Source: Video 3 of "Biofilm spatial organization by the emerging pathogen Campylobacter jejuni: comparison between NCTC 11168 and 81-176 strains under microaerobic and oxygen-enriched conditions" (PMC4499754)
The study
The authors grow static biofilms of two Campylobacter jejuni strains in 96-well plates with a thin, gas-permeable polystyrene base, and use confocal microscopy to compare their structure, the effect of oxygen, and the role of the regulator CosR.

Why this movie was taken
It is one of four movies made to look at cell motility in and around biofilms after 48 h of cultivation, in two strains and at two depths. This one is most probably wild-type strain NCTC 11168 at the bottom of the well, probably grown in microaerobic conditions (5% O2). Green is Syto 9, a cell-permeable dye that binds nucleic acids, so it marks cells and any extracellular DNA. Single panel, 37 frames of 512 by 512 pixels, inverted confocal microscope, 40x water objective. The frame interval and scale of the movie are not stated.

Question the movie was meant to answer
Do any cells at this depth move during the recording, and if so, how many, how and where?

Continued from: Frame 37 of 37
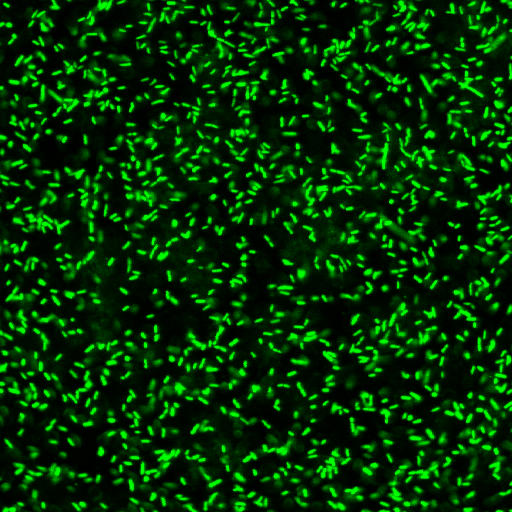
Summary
At the base of this 48-hour culture, *C. jejuni* forms a crowded, mobile population rather than a fixed layer. From other work, the cells are usually propelled by a flagellum at each pole, while surface and matrix contacts can hold them. Here such restraint is rare. About 1,140 Syto 9-stained cells, mostly short rods, are in view in every frame. By frame 4 they are already rearranging between consecutive frames, and they continue to frame 37 at the same density, so arrivals and departures at the focal plane balance.

Short rods cannot be followed one by one, but pooled over the movie those that keep their heading tend to reappear 3 to 7 body lengths farther along their own axis one frame later. A few long cells or unseparated chains can be followed, with strides of a similar distance. One advances, stops and backs up in frames 1-6, then dims at frame 7. The longest track, with a tentative identity through frames 21-23, advances in frames 12-19, stops at 20, probably reverses in 21-23 and again in 24-25, runs to 27, stops at 28, turns in 29-31 and is lost by 33. Intermittent flagellar thrust explains this best. Clumps and rows dissolve within a frame or so, while faint stained deposits and two cells stay put. The frame interval is unknown, so no durations or speeds can be given.

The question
Yes, cells move at this depth: nearly all of them, throughout the field and in many directions. Some also seem to pass vertically through the focal plane. No more than a few percent could be staying within a body length from one frame to the next, and only two cells, side by side, are clearly held, rocking in place in 36 and 33 of the 37 frames. In a companion movie (Video 4), where clustered cells visibly stay put, the same comparison of cell images finds about four in five again, against about one in fifty here, which is chance level. Stationary specks and patches exclude drift of the whole field, and long cells moving differently at frame 31 argue against one shared current. As to how, travel along the body axis over several body lengths points to flagellar swimming. That excess can be counted for roughly 15 percent of short rods; swimmers that turn or change depth would escape this count. Flagella are not visible, and speeds cannot be calculated.

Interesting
First, the long cells or chains run, pause, turn and probably reverse without turning round, as other work describes for ordinary *C. jejuni* [PMC7332011]. I am fairly confident of the stops and of the return at frames 1-6, less so of the reversals at frames 21-25, which depend on dim shapes. Their strides resemble those of the short rods, though each is about five times longer. Faster imaging with labelled flagella, comparing wild type with paralysed and chemotaxis mutants, would test switching; a membrane stain would separate filaments from chains.

Second, faint speckled Syto 9 patches stay fixed while cells are replaced over them. They may be extracellular DNA, a known part of *C. jejuni* biofilm matrix [PMC4498105], or debris that coats the base without trapping cells. Their persistence is sure, their composition a guess. DNase treatment and a cell-impermeable DNA dye would help.

Third, the two held cells show that attachment is possible at this base but rare at this moment. They may be tethered by one pole, which is a guess. The layer may therefore be swimmers beneath or beside a firmer biofilm. Gentle washing, depth stacks over time, killed-cell controls and sparse labelling would show which cells are held and for how long.

